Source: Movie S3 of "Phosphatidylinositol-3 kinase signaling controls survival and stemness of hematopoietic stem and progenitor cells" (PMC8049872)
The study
The authors live-image zebrafish embryos to ask how PI3K signalling, and Pten, which counteracts it, affect hematopoietic stem and progenitor cells (HSPCs). These arise from the floor of the dorsal aorta by endothelial-to-hematopoietic transition (EHT).

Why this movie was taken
It shows the PI3K inhibitor condition in wild-type embryos, treated with 5 µM LY294002 from 32 h post-fertilization (hpf). The tg(kdrl:eGFP) transgene labels endothelial cells and HSPCs arising from them, shown here in grey. Single 3D view, confocal z-stacks (2 µm steps) as maximum projections, anterior left. Coloured spots mark tracked HSPCs; track lines are coloured by time (bar at lower right). Imaging fell between 35 and 48 hpf; the printed clock runs from 0 to 5 h 35 min. Scale bar 40 µm.

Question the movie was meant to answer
How do individual HSPCs behave and what becomes of them during EHT when PI3K is inhibited in a wild-type embryo?

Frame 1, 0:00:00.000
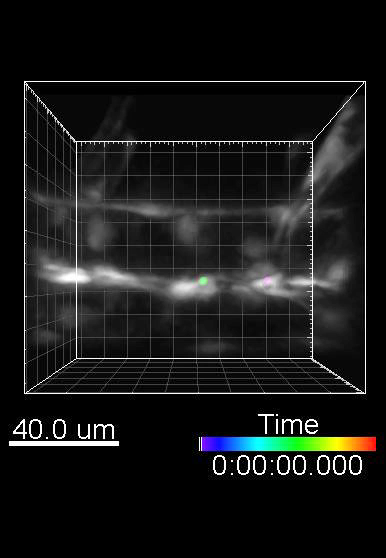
The dorsal aorta is the trunk's main artery, and some endothelial cells in its floor are hemogenic: they can leave the vessel wall and become blood stem and progenitor cells. In normal zebrafish EHT, known from other work, such a cell bends out toward the space beneath the aorta, rounds up, releases its neighbours without opening the vessel, and usually enters the underlying vein to seed the caudal hematopoietic tissue. PI3K makes PIP3, which supports Akt signalling, survival and cytoskeletal remodelling; Pten removes it. LY294002, present for at least three hours by now, should lower PIP3, though it can also hit kinases such as mTOR. The test is whether committed cells still bulge, detach and survive.

At the start, the aorta looks intact: kdrl:eGFP outlines a thin roof, with intersegmental vessels rising dorsally from it, and a brighter, thicker floor across the dark lumen. The floor is uneven, with flat, elongated endothelial cells alternating with plumper ones. The two tracked cells, about 25 µm apart, sit at such thickenings, still within the floor, so they are probably in early EHT. Faint rounded signals in the lumen region may be side-wall cells. One time point cannot show their fate.

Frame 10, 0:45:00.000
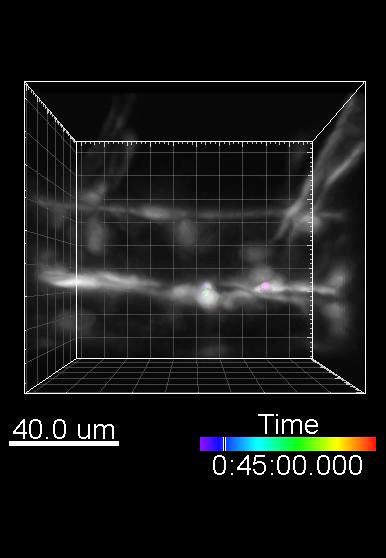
The more anterior tracked cell enters the bulging, rounding phase of EHT within about 25 minutes, so PI3K inhibition has not stopped it from starting to leave the aortic wall. It descends 3–4 µm in the first 15 to 25 minutes, while the roof moves less than 0.5 µm and the other tracked cell about 1 µm, so this is the cell's own movement. By 0:25 it is already a sphere 8–9 µm across protruding beneath the floor. From 0:30 to 0:45 it stays rounded, with a narrow neck on its dorsal side still joining it to the wall.

This neck resembles the last stretch of membrane that holds a normal emerging cell to the aortic floor (PMC6105311). Cortical actomyosin, which contracts the cell in normal EHT (PMC6105311), is probably at work here too. The cell brightens while its anterior neighbour in the floor, at first the brighter of the two, dims. That probably reflects cytosolic GFP gathering in a thicker cell rather than new expression.

The posterior tracked cell remains elongated in the wall, so the two are not synchronized. The rounded cell shows no fragmentation; rounding before division or death cannot yet be excluded.

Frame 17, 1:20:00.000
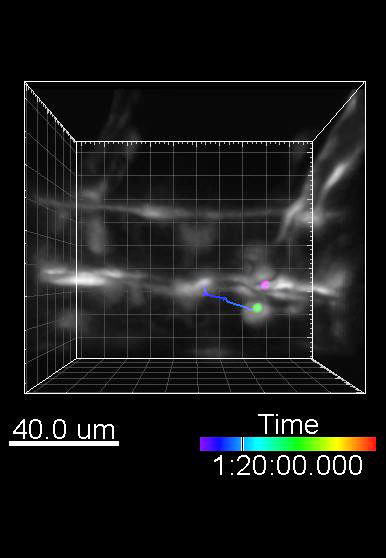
The anterior tracked cell has pulled out of the aortic floor and moved into the space beneath it, so LY294002 has not blocked its exit or migration. By 0:50 the sphere has stretched into a comma, its body reaching posteriorly while a bright foot stays in the floor. It holds this shape through 1:00, and at 1:05 a dark gap opens between foot and body, which fits release. The freed cell then moves 7–8 µm by 1:10 and rounds up again, now about 10 µm across and some 20 µm from where it started by 1:20.

A thin foot that persists until the last moment is also the final step of normal EHT (PMC6105311), although the bright patch left in the floor could be a neighbour. Venous blood flows anteriorly, so this posterior, stepwise movement looks more like crawling than being swept away, and cells newly released by normal EHT migrate in an amoeboid way (PMC6105311). A dim body lies just posterior to the cell from 0:45 to 1:05 and may be its own leading protrusion or another cell. The smooth, unfragmented outline argues against death so far.

The posterior tracked cell is still in the wall. Farther posterior, an untracked oval cell brightens beneath the floor at 0:50–1:10 and is gone by 1:20, leaving its fate open.

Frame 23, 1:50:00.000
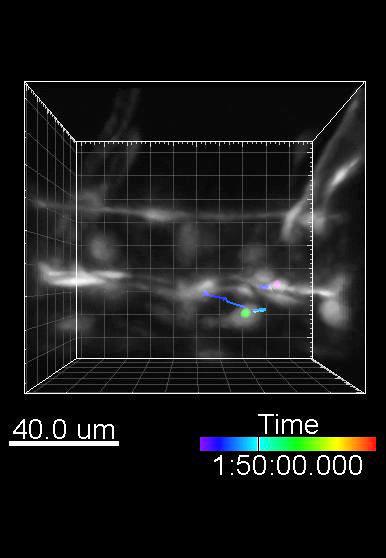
The detached anterior cell has probably switched from travelling to exploring the space beneath the aorta. It stays round and nearly stationary until about 1:35, then spreads along the body axis from 1:40 and moves roughly 5 µm back anteriorly in the last five minutes. Dim material ahead of its anterior side is either its own extension or a separate body. This stretch and reversal suggests crawling, with PI3K inhibition not abolishing shape change, though venous flow, which runs anteriorly, could now be helping. A dim mass beneath the posterior floor draws closer from 1:25, lies against the cell's posterior side at 1:35, and is no longer separate at 1:40. It may be a passing cell or part of this cell, so the cell's identity here is slightly uncertain.

Farther posterior, an untracked cell appears beneath the floor at 1:25 and grows by 1:45 into a bright sphere about 9 µm across, probably another EHT cell, though it could have arrived from elsewhere because its origin isn't resolved. The posterior tracked cell shifts some 5 µm posteriorly by 1:25 but remains in the wall. No cell is seen fragmenting.

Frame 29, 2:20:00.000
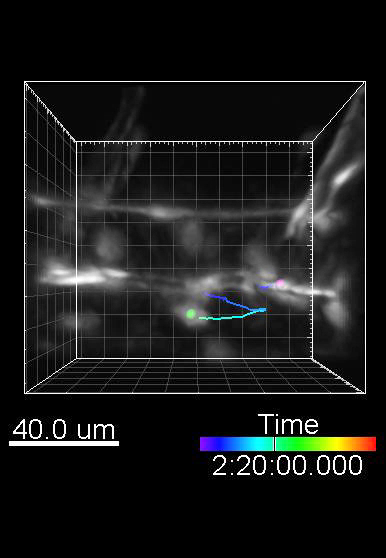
The detached anterior cell migrates by reaching forward and then drawing up its rear, so cells exposed to LY294002 can still move actively after leaving the aorta. It travels about 20 µm anteriorly, ending almost beneath the stretch of floor it came from. A dim anterior extension joins it by 1:55, and by 2:00 its leading edge is already where it will stop. The cell's mass then follows: the body advances some 11 µm by 2:00, and between 2:05 and 2:20 the front barely moves while the rear shortens by about 6 µm, leaving the cell rounded again.

The direction matches venous flow, but extension first and rear retraction afterwards suggest a cell gripping its surroundings and crawling, probably by actin-based protrusion and contraction. Whether it is in the vein or the tissue around it is unclear. Its two lobes at 2:05, about 9 µm apart, are one mass by 2:10 to 2:20, so they were probably front and rear of one cell, although a second cell merging into its outline cannot be excluded. There is no sign of a completed division or of fragmentation.

The posterior tracked cell remains in the floor, and the untracked sphere still lies against the floor, showing that exit remains unsynchronized.

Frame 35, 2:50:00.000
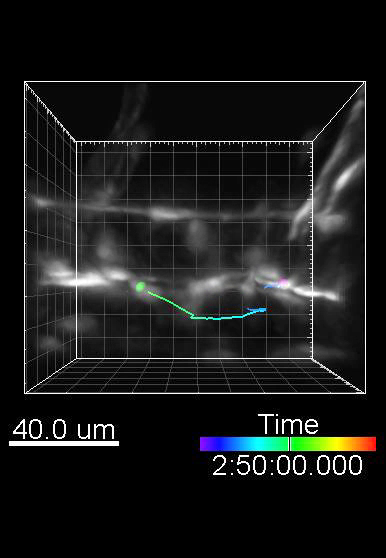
The detached anterior cell has moved back up against the underside of the aorta, so under PI3K inhibition it is neither dead nor carried off by circulation. It stays put until 2:25, begins to shift by 2:30, then stretches and travels about 20 µm anteriorly and dorsally, mostly in two quick steps by 2:40. It then stops for ten minutes, dim and elongated beside the floor. Venous flow could not easily account for the dorsal component or this halt, which strengthens the case for crawling and adhesion, probably in the subaortic space. The projection cannot show whether it touches the aortic wall, and dim material near its former resting place could be its tail or another cell.

The untracked posterior sphere is present at 2:30 but gone at 2:35, with no visible fragments. It may have entered the bloodstream or left the imaged volume, though death isn't excluded. The posterior tracked cell is still in the floor.

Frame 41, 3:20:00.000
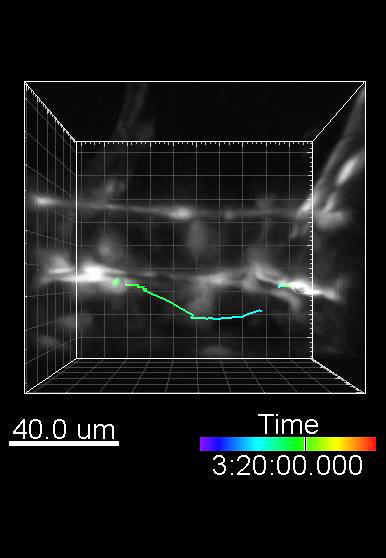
The detached anterior cell is creeping along the underside of the aorta rather than leaving in the circulation. It barely moves until 3:10, with its dim, slightly elongated body trailing posteriorly, then advances roughly 2 µm by 3:15 and another 5 µm by 3:20, reaching a bright group of floor cells. The roof does not drift forward with it, so this is the cell's own movement, probably adhesion-dependent crawling that persists under LY294002. Whether it rejoins the wall or only passes beneath it cannot be resolved in projection.

The posterior tracked cell may be entering a more active phase. From about 3:05 the adjacent floor becomes brighter and thicker, and by 3:20 its track shifts some 6 µm posteriorly onto this compact signal. This could be the cell gathering itself before bulging, although overlap with a neighbour could mislead the tracking. A dim curved process beneath it lengthens ventrally by 3:20, and a ventral bulge appears in the mid-floor from 2:55, but no new detachment or fragmentation is visible.

Just anterior to the posterior tracked cell, a dim kdrl-positive strand now runs from the floor to the roof, its tip just above the roof. It may be one of the venous secondary sprouts that begin leaving the vein around 30–32 hpf in other work (PMC6737902).

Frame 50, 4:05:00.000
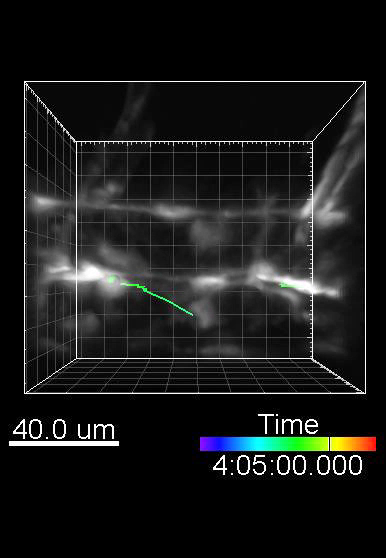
Under PI3K inhibition, a further cell probably leaves the aortic floor while the first emigrant stays settled beneath it. The dim ventral bulge noted in the mid-floor lengthens downward to about 3:50. By 4:00 it is a rounded body roughly 8–10 µm across, with a dark gap between it and the floor by 4:05, while the floor above looks continuous. This fits EHT with neighbours closing behind the leaving cell, although a cell already beneath the floor could overlap it in projection.

The anterior tracked cell shifts only about 2 µm and becomes a clear smooth sphere by 3:50, so its crawling has paused. It may be adhering to the floor, and prolonged intact rounding argues against death.

The posterior tracked cell is still followed along the bright floor strip, which lengthens by 4:00–4:05 and so gives no sign of gathering to bulge. The curved process beneath this strip persists throughout, its ventral tip swelling and dimming between 3:35 and 4:05. It could be a cell already reaching out of the wall, perhaps the tracked cell itself, with the bright strip belonging to a neighbour. The kdrl-positive strand between floor and roof persists just anterior to it.

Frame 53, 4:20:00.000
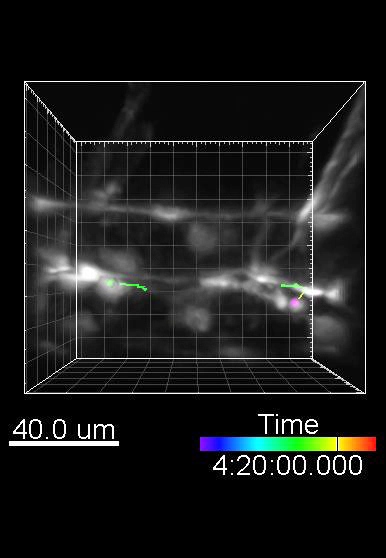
The posterior tracked cell, long confined to the wall, now appears to leave the aortic floor, so PI3K inhibition has not blocked its exit. A late exit is not by itself a drug effect, since normal cells take widely varying times, on average over five hours from the first cup shape (PMC6105311). By 4:10 its tracked position drops about 5 µm ventrally, onto the end of the curved process already lying beneath the floor. The bright floor strip stays behind, so it was probably largely a neighbour, and the process was probably the leaving cell.

Between 4:15 and 4:20 the process ends in two small, bright, rounded bodies, each roughly 4–5 µm across, still joined anteriorly to the floor by strands. They could be lobes of one contracting cell, two neighbouring cells, or early fragmentation. Blebbing alone would not mean death, because normal emerging cells also bleb on this side (PMC6105311). Their small size makes death a real possibility here, but they have not dispersed.

The mid-floor emigrant remains round and clearly separate, and the anterior cell stays put. Another dim round body appears beneath the posterior floor by 4:15; its origin is unseen. Above the floor, a thin process from the base of the posterior intersegmental vessel reaches down to the floor by 4:15–4:20, so vessel remodelling continues here.

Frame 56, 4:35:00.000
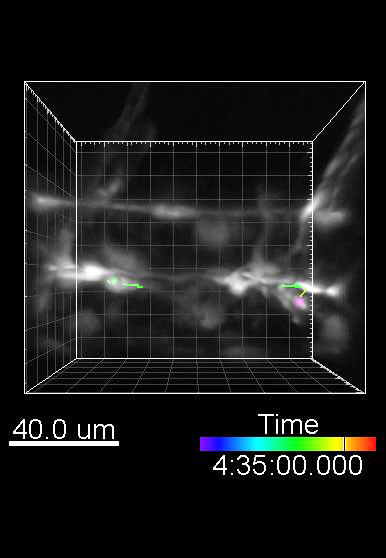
The posterior tracked cell has failed to settle into a smooth sphere after leaving the floor, which makes early disintegration under PI3K inhibition more plausible, though still unproven. Its two round bodies fold into a ring-like cluster by 4:25. By 4:30 they form an irregular mass, still close beneath the floor, with a small ventral lobe reaching past the tracked spot, and this persists at 4:35. Weak PIP3–Akt survival signalling could favour such blebbing, but a motile cell extending protrusions or overlapping neighbours could look the same, and no pieces have clearly separated.

Just anterior, an untracked floor cell appears to begin EHT: between 4:25 and 4:30 its elongated body shortens and thickens into a bright mass bulging ventrally, probably by cortical contraction. It still joins the floor at 4:35.

The mid-floor emigrant becomes dimmer and less sharply outlined by 4:30, perhaps through spreading or moving out of focus. The anterior cell remains compact beneath the floor, with only a slight shift.

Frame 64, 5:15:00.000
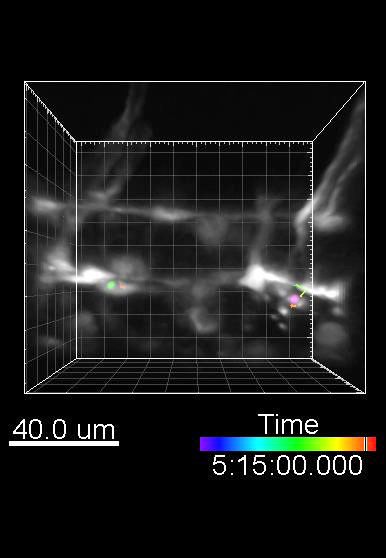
The posterior tracked cell is now breaking apart beneath the aortic floor, most likely by apoptosis, so under PI3K inhibition it leaves the wall but does not survive. A separate piece under 3 µm across lies below it by 4:40, while the main body stays a lobed mass until 4:55 and stretches at 5:00. By 5:10 it has split into discrete bright bodies, and by 5:15 several, about 2–4 µm across, are scattered over some 12 µm, too small and numerous for division. The largest stays close beneath the floor. Lost PIP3–Akt survival signalling is a plausible cause, with caspase-driven contraction probably cutting up the cell, but this movie alone cannot exclude phototoxicity.

The anterior cell stays intact, lengthening against the floor and shifting only a few micrometres back and forth, so death is not uniform. The mid-floor emigrant becomes crescent-shaped without fragmenting.

The untracked floor cell's bulge flattens by 4:55, then the bright signal gathers some 9 µm farther posterior within the floor, so my suggestion that it was beginning EHT now looks doubtful. It collects at the foot of the kdrl-positive strand that rises to the roof, which also brightens. It may therefore belong to a sprouting or reshaping endothelial cell, although projection could simply stack the two.

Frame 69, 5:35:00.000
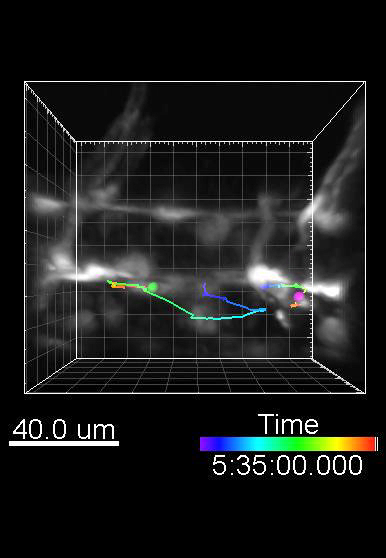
The posterior tracked cell completes its disintegration beneath the aortic floor, which strengthens the case for apoptosis. By 5:30 the fragments scattered at 5:15 have dwindled to two bright pieces, one tucked against the floor and one 3–4 µm across farther below, with a few faint remnants. By 5:35 the lower one has a small tail, and no whole cell re-forms. The missing pieces have dispersed, left the volume or been engulfed, perhaps by unlabelled macrophages. The cell's marker is lost from 5:25, so its return in the closing track summary does not mean survival.

The anterior cell still moves. Its marked position shifts about 5 µm posteriorly along the underside of the floor by 5:30, then about 10 µm more by 5:35, as its dim body stretches out posteriorly. Opposing venous flow, this again suggests crawling, though part of the last step may be stretching rather than travel. The mid-floor emigrant dims but does not fragment.

Between the two, the bright signal at the foot of the roof-to-floor strand is now a compact mass about 10 µm long. It has not bulged out beneath the floor, so it is either an endothelial cell feeding the strand or one rounding up before EHT.

Under LY294002, then, cells can leave the wall and migrate, but survival after exit differs. Two tracked cells, without a control here, cannot show that PI3K loss caused the death.

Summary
Hemogenic endothelial cells in the aortic floor become blood stem and progenitor cells by bending out, rounding and releasing their neighbours. In normal EHT, actomyosin drives the contraction and freed cells crawl in an amoeboid way (PMC6105311), while PI3K–PIP3–Akt signalling generally supports cell survival and motility. With LY294002 present, the two tracked cells differed. The anterior cell was a sphere beneath the floor by 0:25, stretched on a foot from 0:50, and separated from the wall at 1:05. It moved posteriorly, then anteriorly from about 1:45, reached the underside of the floor by 2:40, and stayed near it, intact and mobile, to 5:35. Its identity is slightly uncertain around 1:35. The posterior cell was followed in the wall until about 4:05, although a process beneath the floor was already present by 3:20. It appeared to leave at 4:10–4:20, became lobed, and split into small bodies at 5:10–5:15, with a few pieces left by 5:35. An untracked mid-floor cell probably left by 4:05 without fragmenting. The floor showed no lasting gap, so neighbours probably closed behind leaving cells.

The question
The movie answers partly. With PI3K inhibited, HSPCs could still round, leave the floor and move: the anterior cell shows this at 0:25, 1:05 and 1:50–3:20. Their fates diverged. That cell was still intact at 5:35, though neither its entry into circulation nor its later fate was seen. The posterior cell appeared to leave at 4:10–4:20 and very likely died by apoptosis, as its fragmentation at 5:10–5:15 shows. Exit is therefore not sufficient for survival. The study's other movies give context but no untreated wild-type control. In an embryo lacking Pten (Movie S1) one tracked cell breaks into small round pieces within about 20 minutes while others stay whole. In a Pten-lacking embryo given the inhibitor (Movie S2) a rounded cell stays whole beneath the floor to the end. Both too much and too little PI3K signalling may thus endanger emerging cells. Without an untreated control, a death marker or a readout of PIP3, two tracked cells cannot show that the inhibitor caused the death or how often it occurs.

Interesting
1. The anterior cell reversed direction, paused, and returned to the aortic underside (1:50–3:20), moving posteriorly again by 5:35. On its way its front reached its goal by 2:00 and its rear was drawn up by 2:20. It may be held in a subaortic niche by adhesion or chemokine cues. I am fairly confident it crawled, less so about the niche. Labelled vein and blood flow, with actin or integrin reporters and Cxcr4 inhibition, would test this.

2. The posterior cell broke up only after it appeared to leave the wall, and its fragments dwindled within about 20 minutes. Loss of wall-derived survival signals may expose a need for PI3K, with macrophages clearing debris. I am moderately sure of the timing; clearance is a guess. Caspase and PIP3 reporters, *mpeg1* labelling and Akt rescue would test it.

3. A kdrl-positive strand spanning the posterior aorta between floor and roof appears at about 2:50–3:05, and its tip above the roof brightens until 5:35, while a bright mass gathers at its foot from 4:35. A second, thin process reaches down from the base of the neighbouring intersegmental vessel at 4:15–4:20. The first could be a venous secondary sprout passing beside the aorta, a wave that starts at 30–32 hpf (PMC6737902), or a reshaping side-wall cell. Confidence is moderate that it grows and low in its identity; optical sections and a venous reporter such as *flt4* would distinguish them.

